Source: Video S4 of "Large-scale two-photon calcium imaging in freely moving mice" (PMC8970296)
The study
The authors build a head-mounted two-photon microscope under 3 g (MINI2P) and test it in several brain areas of freely moving mice.

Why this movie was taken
It shows example recordings from medial entorhinal cortex, imaged through an implanted prism in a transgenic mouse expressing the calcium sensor GCaMP6s in excitatory neurons (brighter when calcium rises). The mouse foraged for crumbs in an 80 cm square box in 1 h sessions, filmed from above; two planes 40 µm apart were imaged at 7.5 stacks per second. Part I: the two planes (labelled -140 and -100 micron), four boxed cells. Part II: one plane, a zoom and three adjacent cells. Each cell has one colour, with an outlined close-up, a dF/F trace with event ticks, and a panel for its calcium events on the animal's path (grey); the lower left panel shows the box with a running clock. Replay x5; the parts are separate excerpts, so the clock may jump. Scale bars 200 µm and 25 µm (zoom).

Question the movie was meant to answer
How does each cell's calcium activity relate to where the mouse is, and how do cells in different planes or next to each other compare?

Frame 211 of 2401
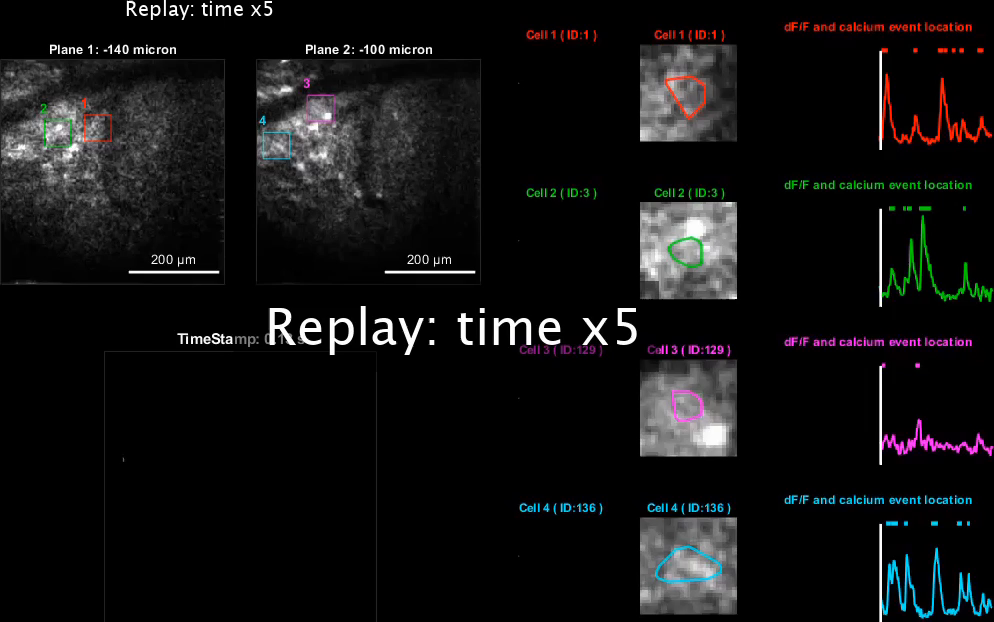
Excitatory neurons of the medial entorhinal cortex help a foraging mouse track where it is, combining self-motion, heading and boundary cues. In other recordings from this region, grid cells fire at regularly spaced places across the floor, while border and head-direction cells follow walls or heading; the authors' opening card already calls the four cells shown here grid cells. Spike bursts open voltage-gated calcium channels; GCaMP6s binds the incoming calcium and brightens, then dims over roughly a second, so each transient is a delayed, smoothed report of firing. The experiment asks whether each cell's events gather at particular places, and whether cells in planes 40 µm apart share them.

The session has only begun: the clock reads 0.13 s, the mouse's path is a speck near one wall, and the maps hold no pattern, so the label cannot be tested yet. Labelled cells are brightest in one part of the tissue in both planes, perhaps because expression or focus varies across it. The traces run ahead of a time cursor at their left edge by about 37 s. They show cells 1, 2 and 4 producing repeated, large transients at partly different times, while cell 3 stays near baseline with few events. Bright neighbours beside cells 2 and 3 could leak some signal into their outlines.

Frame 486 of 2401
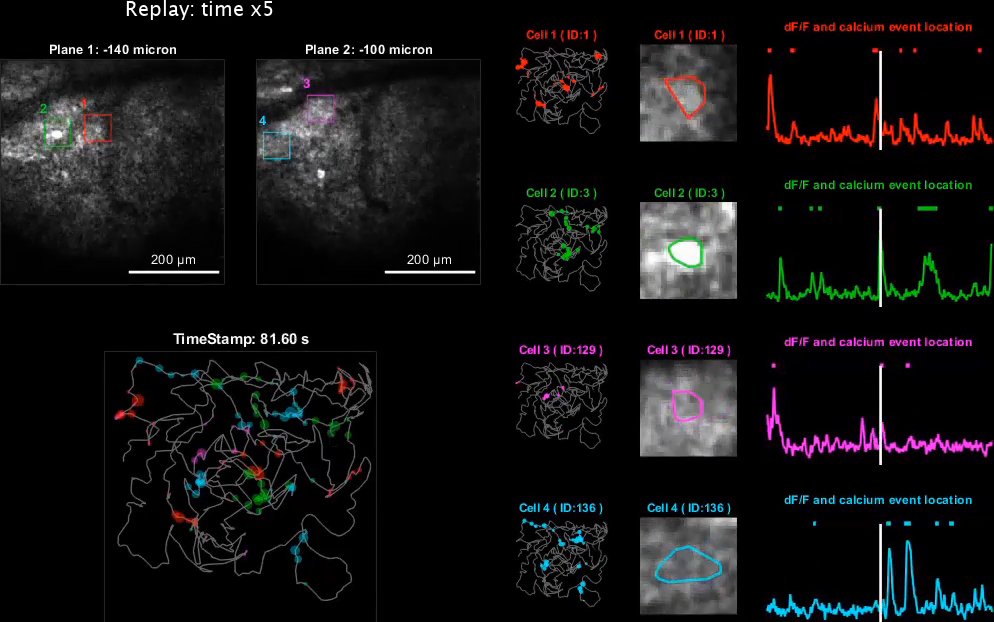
The entorhinal neurons are now firing in scattered patches of the floor, as spatially tuned cells would, while the mouse covers much of the box by 81.60 s. Cells 1, 2 and 4 each have several separated event clusters, with long stretches of path between them carrying no events. The clusters differ between cells: near the centre, those of cells 1 and 2 lie side by side. This fits grid cells with offset fields, but coverage is too thin to show regular spacing or rule out tuning to heading or walls.

Cell 3 fires sparsely, its few events mostly left of centre. Cell 4, active early, is then nearly silent for over 30 s, probably because the mouse is away from its preferred places.

Cell 2's soma now fills its outline as its trace peaks, so this calcium rise is its own. Bright neighbours flared beside cells 2 and 3 earlier without raising their traces, which weakens my worry about leaked signal.

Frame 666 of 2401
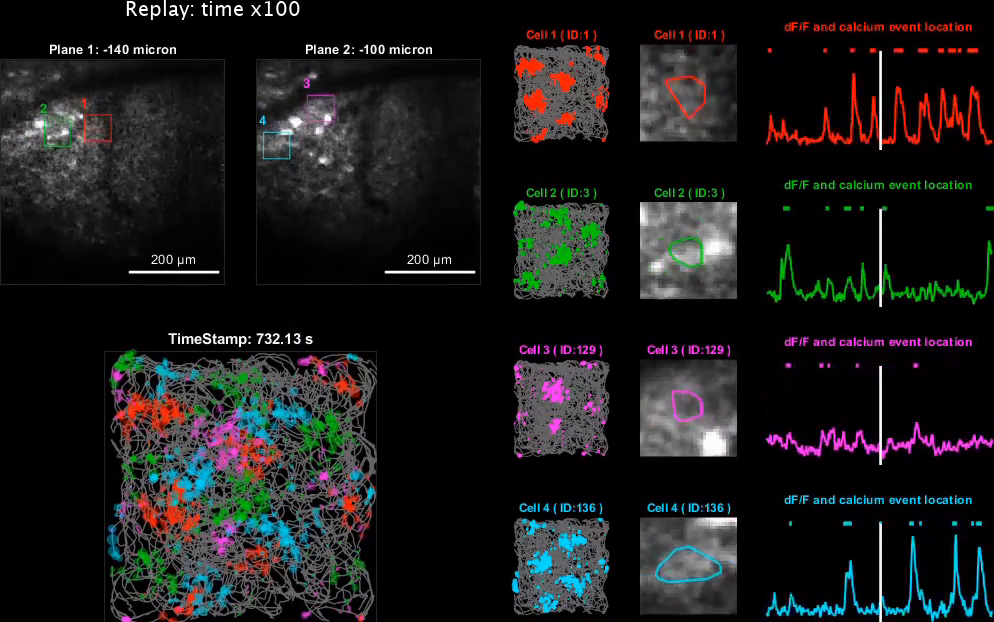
The entorhinal neurons now show a stable spatial code: by 732.13 s the mouse has crossed nearly the whole floor, yet events still pile up in compact fields. Several early clusters of cells 1, 2 and 4 filled in on repeated passes, which argues against tuning to walls or heading alone. In each of these three cells, neighbouring fields form rough triangles about 30 cm apart, as expected of the grid cells the authors say they are, though no grid score is shown. Cell 3, with smaller transients, has two strong fields, one just above the centre and one below it, and weaker groups elsewhere, so its lattice is still incomplete.

The fields of cells from both planes interleave with little overlap, so these cells share a similar spacing but differ in phase. In attractor models, recurrent connections among grid cells hold such offsets fixed [PMC10874432].

Cell 4's soma brightened around 91–100 s with its large transients, confirming its own activity. A bright neighbour beside cell 3 again leaves its trace near baseline.

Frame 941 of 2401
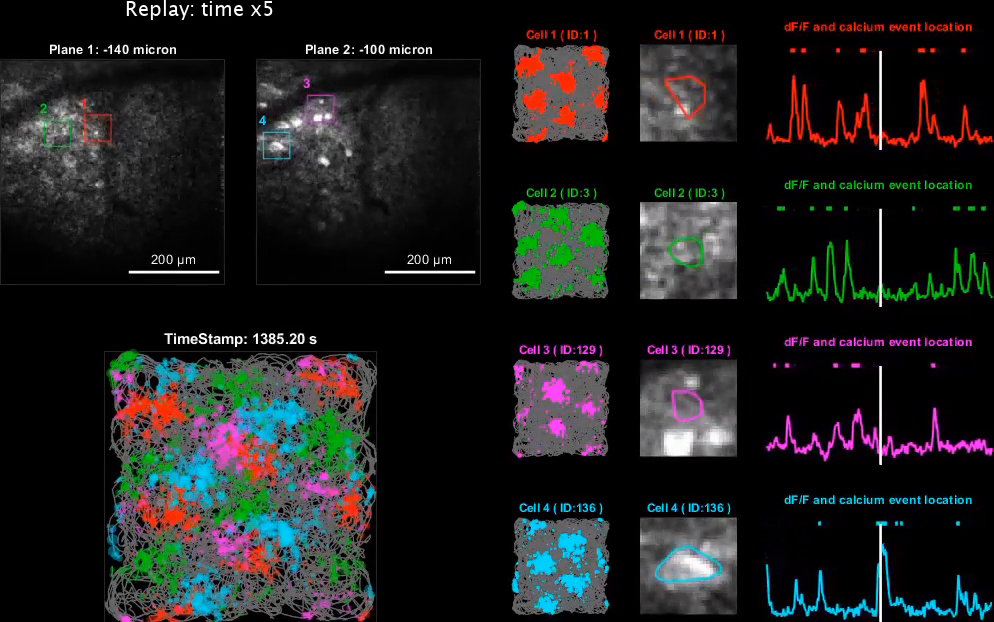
The entorhinal cells keep the same spatial code for another 11 minutes: by 1385.20 s new events have mostly filled in existing fields, which neither drift nor merge. Cell 3 changes most. A once-weak group near the right side has become a compact field, and with its two central fields makes a nearly equilateral triangle, about 30 cm per side. So cell 3 now shows the grid pattern its label promised, with similar spacing to the others but sparser events.

The cells often fire one after another, but not exclusively. Cell 1's soma brightened near 1332 s, cell 3's near 1335 s with its own large transient, and cell 4's soma now fills its outline at a trace peak while the others sit near baseline. Around 1353–1357 s and 1368–1372 s, however, transients of cells 1, 2 and 3 overlap within a few seconds. Offset fields would give both results: alternation when the mouse crosses well-separated fields, overlap where fields touch and GCaMP6s decays slowly. Shared network input probably keeps the phases locked across both planes, though the movie shows only the stable offsets. Bright neighbours beside cell 3 again leave its trace low.

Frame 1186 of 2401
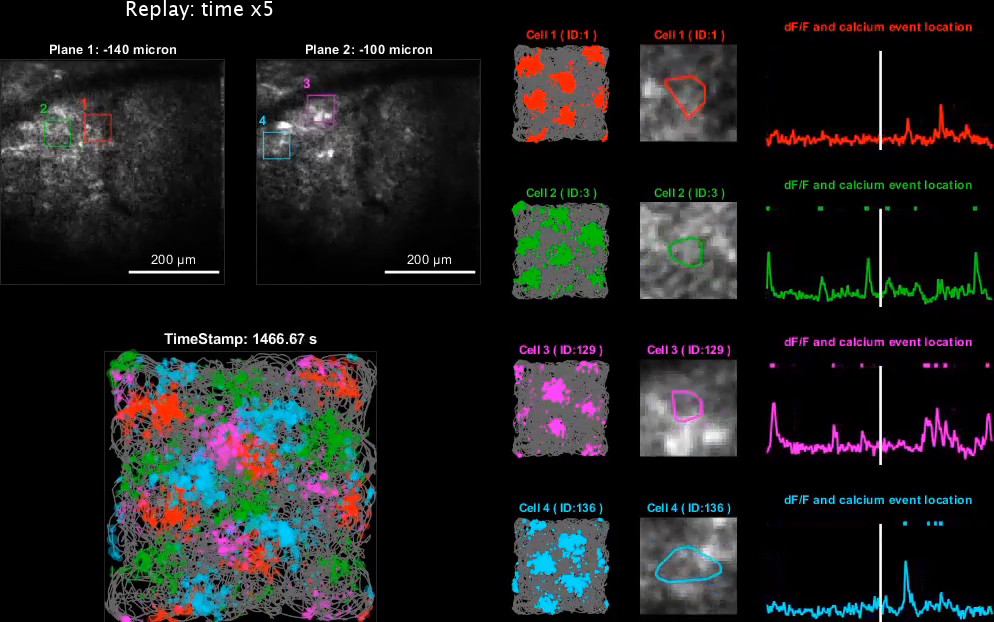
The neurons briefly go quiet and then pick up again, against an unchanged map. Near 1398 s cell 1's soma lights up alone, and a transient in cell 3 follows about 4 s later. Between 1409 and 1415 s cells 1, 2 and 4 fire within seconds of each other, and near 1425 s cells 1 and 4, in different planes, are bright together, cell 1's peak slightly the earlier. True overlap at field edges, or GCaMP6s's slow decay as the mouse passes between touching fields, would let transients coincide.

After about 1429 s cells 1 and 4 give no events through 1466.67 s, while cells 2 and 3 produce occasional ones, so the silence is selective. Probably the mouse is away from the fields of cells 1 and 4. Both planes also dim by about a fifth around 1438–1450 s. The brightest cells fade most, as if fewer neurons were active, perhaps because the mouse slowed and network drive fell; the dark background dims a little too, so a focus change could contribute.

By 1466.67 s other neurons are bright while all four sit near baseline, as expected if different cells code different places. The fields have not moved.

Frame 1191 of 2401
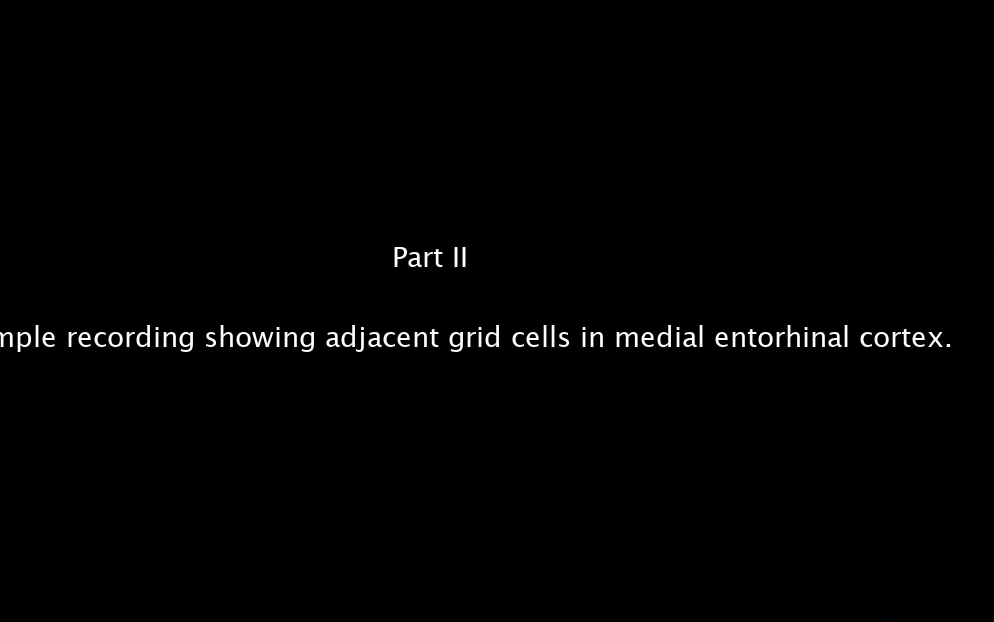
No neural activity is visible here: the first excerpt has ended at 1466.67 s with its fields intact, and a title card introduces adjacent grid cells. A matching card had named the first four as grid cells, and their maps bear that out.

The question now narrows from cells in separate planes to immediate neighbours. In other work, grid cells of one module share spacing and orientation, and imaging studies report clusters within a module whose cells together cover the full range of phases in topographic order [PMC11530233]. If touching neurons fire in offset fields, each is probably reading a different balance of inputs from the local network, rather than copying its neighbour.

Adjacency also makes leaked fluorescence a stronger concern. Leakage would make neighbours' maps look falsely alike, so clearly separate fields would be the more convincing result.

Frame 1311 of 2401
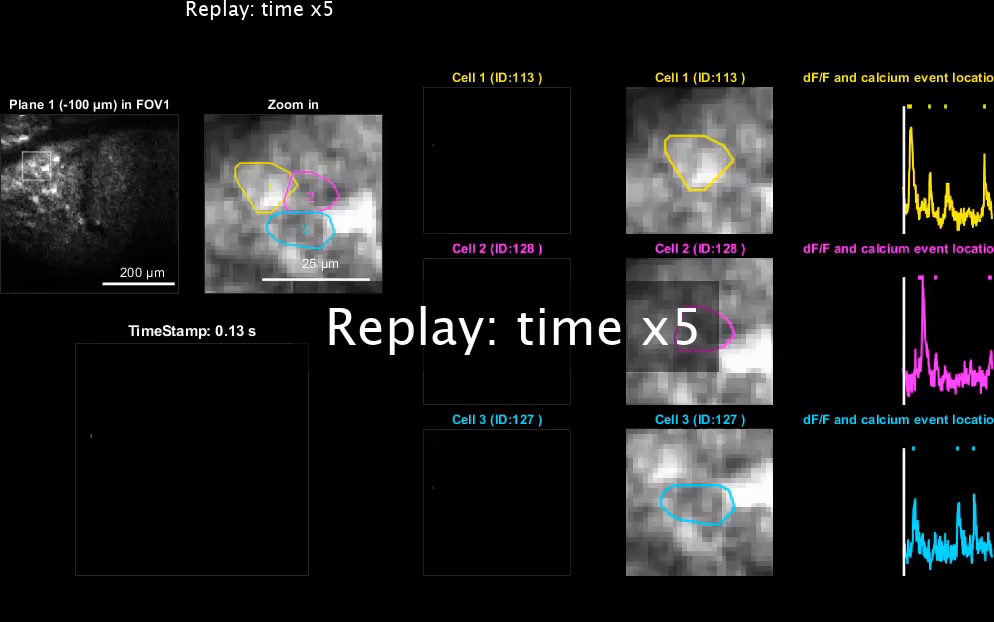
A new excerpt opens on three excitatory neurons packed side by side, roughly one soma width between centres (about 10 µm by the zoom's bar, nearer 20 µm by the whole-plane bar), so they sit in much the same local circuit. The clock reads 0.13 s again, and the mouse's starting point and the bright cells of the -100 µm plane match the start of the first excerpt, so this is probably the same session replayed for other cells. With the path still a speck, their spatial fields cannot yet be compared.

The traces, which again run ahead of the cursor, suggest the neighbours do not simply copy each other. Their first transients come close together, cell 1 and cell 3 slightly before cell 2's large one, but cell 3 then has two transients with no matching peak in cell 2. Separate timing like this would follow if each cell fires in its own fields, though only the maps can show that.

A very bright neighbour lies against cells 2 and 3, and the outlines of cells 1 and 2 slightly overlap, so shared fluorescence could explain some near-coincident events. Cells 2 and 3 start near baseline beside that bright neighbour, but dF/F would hide any steady leak.

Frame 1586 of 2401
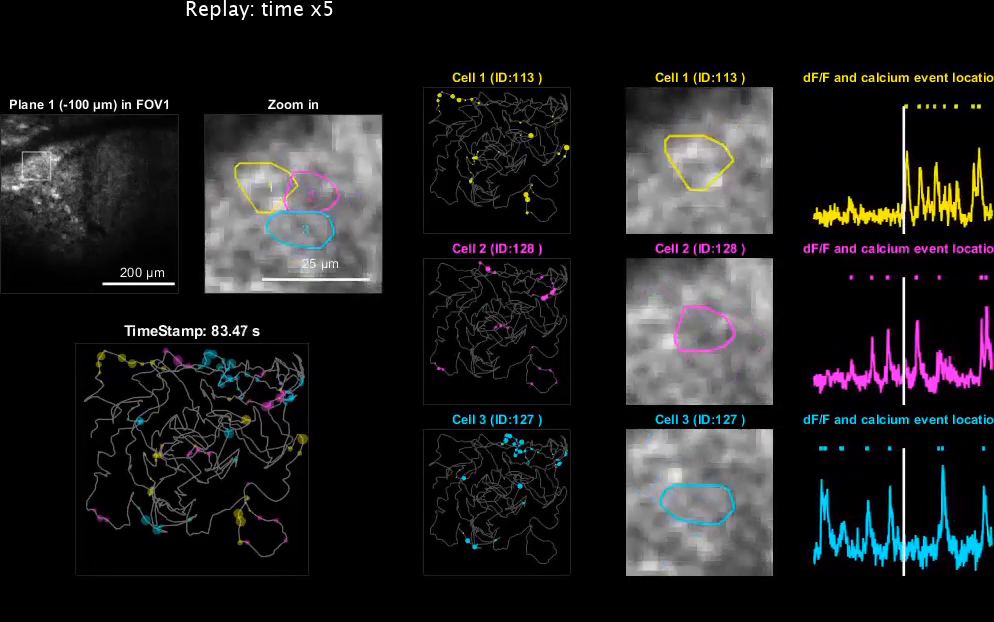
The adjacent neurons are firing at largely different places, as expected of neighbouring grid cells with offset phases. The close first transients now read as a sequence along the mouse's path: cell 1 near one corner, then cell 3 farther along that wall, then cell 2 near the next corner. By 83.47 s the mouse has crossed much of the box and each cell has several separated event groups, though too few passes have accumulated to show a lattice.

The path repeats the first excerpt's turn for turn, so both excerpts come from one session and all seven cells were recorded together. Several of cell 1's transients, near 2–4, 17 and 37 s, coincide with those of the first excerpt's cell 4 in the same plane, more than three times farther away than its touching neighbours; the two may share fields.

Cell 1's soma brightens at its 38.53 s peak, but the cell then gives no marked events from about 42 s until the end of the interval, while cells 2 and 3 continue firing. Cell 3's soma fills near 53 and 68 s with its own transients.

The bright neighbour beside cells 2 and 3 later dims without a matching drop in their traces, weakening the steady-leak concern. At 21.87 s, however, other bright structures touch cell 3 during a transient, so leakage remains possible there.

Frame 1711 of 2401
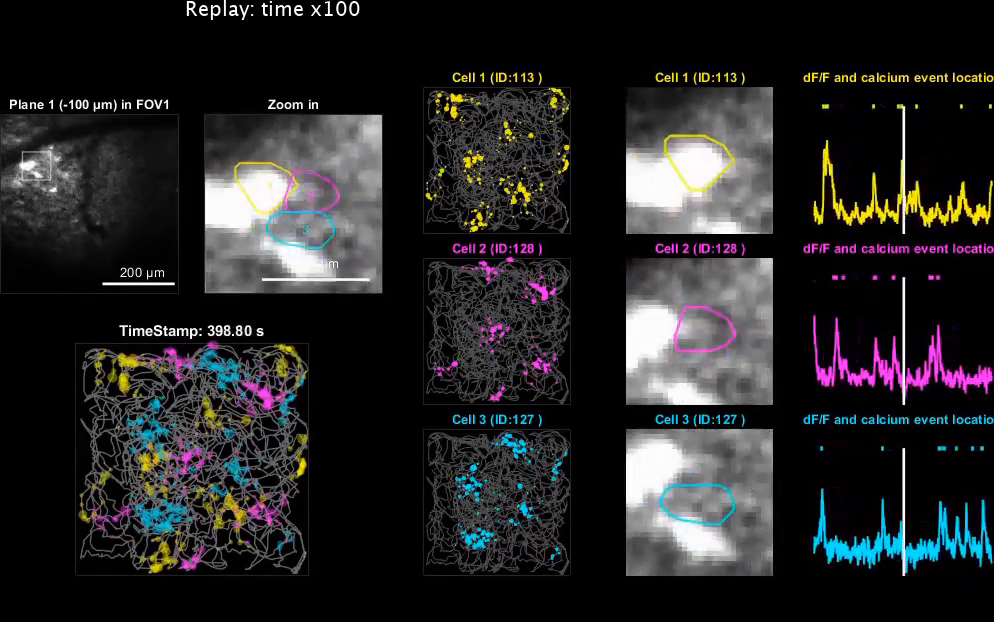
The adjacent neurons now show a grid-like map with separate phases. By 398.80 s the mouse has covered most of the floor, and repeated passes have built compact fields. Cell 2 fires at the centre and in five places around it, each about 34 cm away, close to a hexagon with one corner missing. Cells 1 and 3 form triangles of similar spacing. Most of cell 3's main fields lie roughly 10–15 cm to the same side of a cell 1 field, as if one lattice were shifted. The early firing along walls and in corners therefore looks like the edge of a lattice rather than border tuning.

Neighbours that share spacing but not phase probably receive different combinations of local network input.

Leakage looks too weak to create these maps. Cell 1's soma is bright at 96.67 and 398.80 s while cell 2 stays near baseline, and cell 3's soma fills its own outline near 100 s as its trace rises. At 398.80 s an unlabelled structure on the far side of cell 1 is just as bright, so some of cell 1's signal could be borrowed from it. At 90.13 s cells 1 and 2 are active nearly together, so some leakage between them also remains possible.

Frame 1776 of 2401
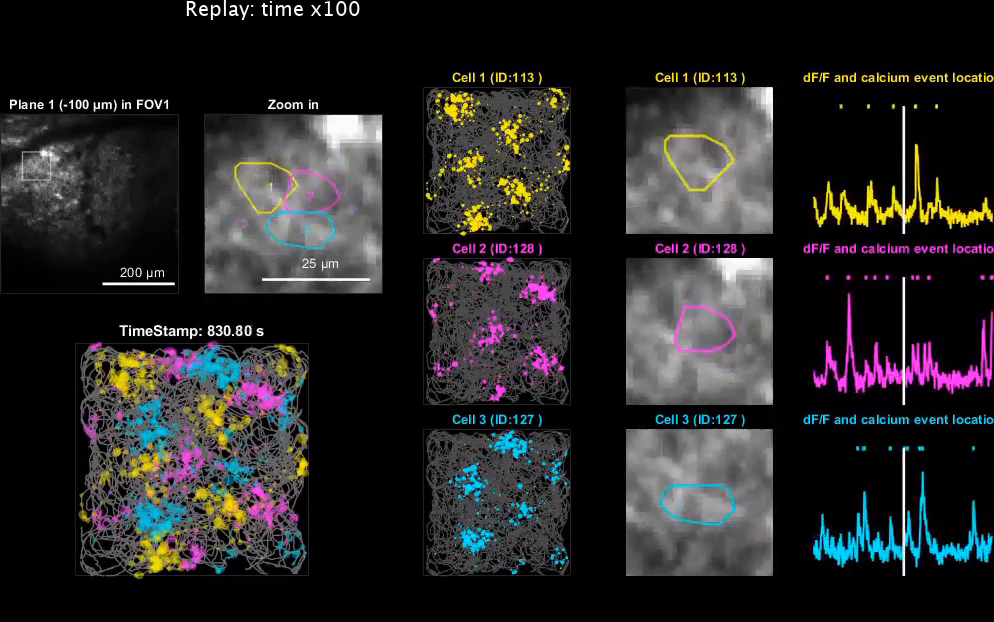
The adjacent neurons keep their lattices anchored to the box for another seven minutes. By 830.80 s denser coverage has mostly thickened existing fields and left the gaps between them. Self-motion tracking alone accumulates error, which would smear the fields, so walls or other landmarks probably keep correcting the mouse's position estimate; in other work, mouse grid patterns broke down in darkness [PMC5026695].

Cell 2's hexagon is now nearly complete: a few events have appeared by the left wall, about 34 cm from the central field, where I had noted a missing corner. A handful also appear in the upper left corner, about one spacing farther on. The left and lower-left fields remain weak, perhaps because the walls cut them off or because their firing is lower; in other recordings, one grid cell's fields differ in peak rate [PMC5558037]. Cell 1's fields have filled in most, and most of cell 3's still sit beside them with the same offset.

Leakage between them is now harder to argue. At 764.13 s cell 1's soma is intensely bright, with an unlabelled structure on its far side, while touching cell 2 is near baseline, and at 601.47 s cell 2 is between two large transients while cell 1 is quiet.

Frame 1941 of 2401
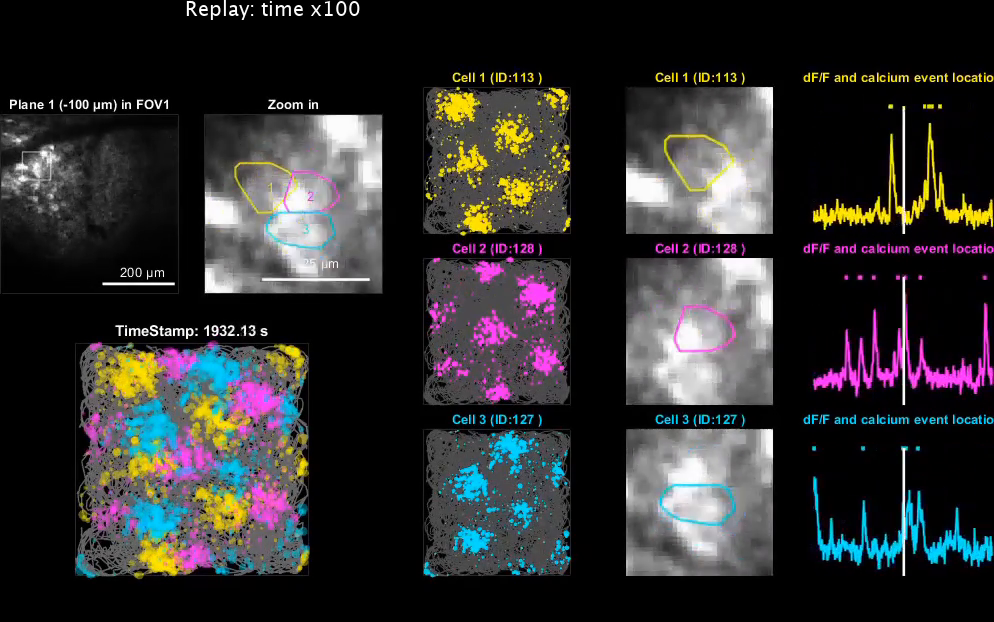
The three neighbouring grid cells hold the same lattices for another 18 minutes: by 1932.13 s the fields are denser, and none has visibly moved, merged or disappeared. Cell 2's weak fields by the left wall and at lower left are now clear, so its hexagon is complete. Cell 3 adds a small group in the lower left corner, where continuing its lattice by one spacing predicts a field. Sparse events between fields also accumulate, so firing is concentrated there rather than confined to them.

Because both excerpts come from one session, the maps can be compared directly as the clock passes the first excerpt's end. Cell 1's fields fall within about 4 cm of those of the first excerpt's cell 4, a distant cell in the same plane, while its touching neighbours stay offset. Distance alone therefore does not set phase here: similar inputs can probably reach separated cells.

The activity remains selective. Cell 1's soma is brilliant near 999 and 1201 s while cell 2's trace stays near baseline; around 1735 s cell 1 is silent as cells 2 and 3 fire. At 1932.13 s, about 4 s after a cell 1 transient, cell 2 peaks and cell 3 rises as a bright area spans their border. The mouse may be passing where their fields meet, but leakage could contribute to this coincidence; it cannot easily explain their separate maps.

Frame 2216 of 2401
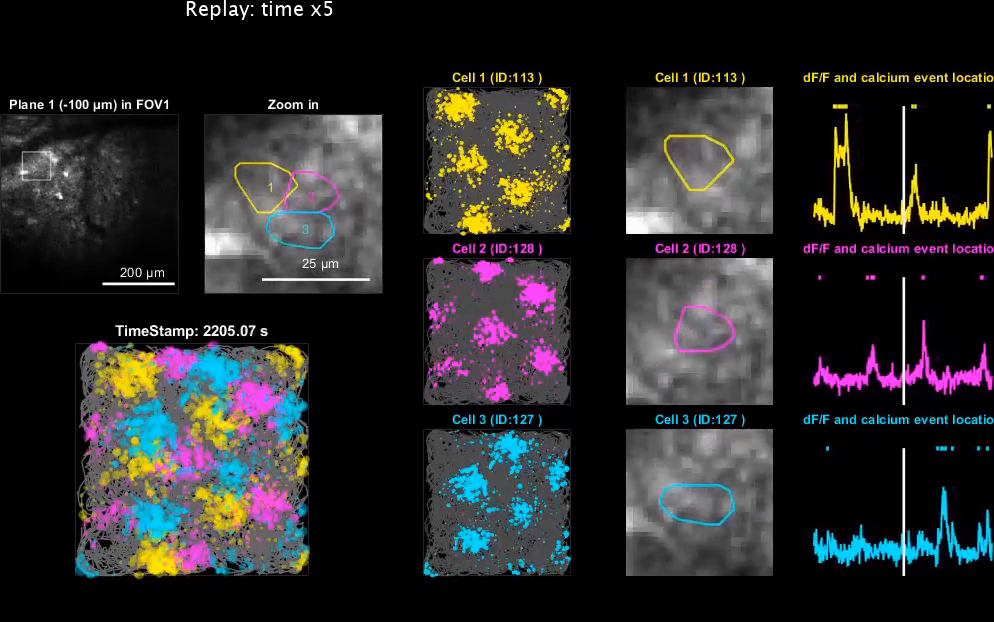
The lattices keep strengthening at the box edges where their own geometry predicts. By 2205.07 s cell 3's field by the right wall, present but sparse since the first minutes, has become dense, and cell 2's few events in the upper left corner have grown into a clear small group. Each lies about one spacing from neighbouring fields of the same cell, so wall and corner firing again looks like fields clipped by the box. Their slow filling may mean the mouse visits these places less often, or that the cells fire more weakly there.

From 2133 s the neighbours' large transients come at different times. Cell 2 peaks near 2141 s and cell 1 about 4 s later, although smaller cell 2 events accompany and follow cell 1's. Cell 1 then stays active for about 5–6 s from 2176 s while cells 2 and 3 remain near baseline. Its multiple peaks suggest repeated bursts, probably as the mouse lingers in or crosses a field, rather than slow sensor decay alone. Cell 3 gives only two small events.

At 2205.07 s all three are quiet beside a bright neighbour, further evidence against strong leakage.

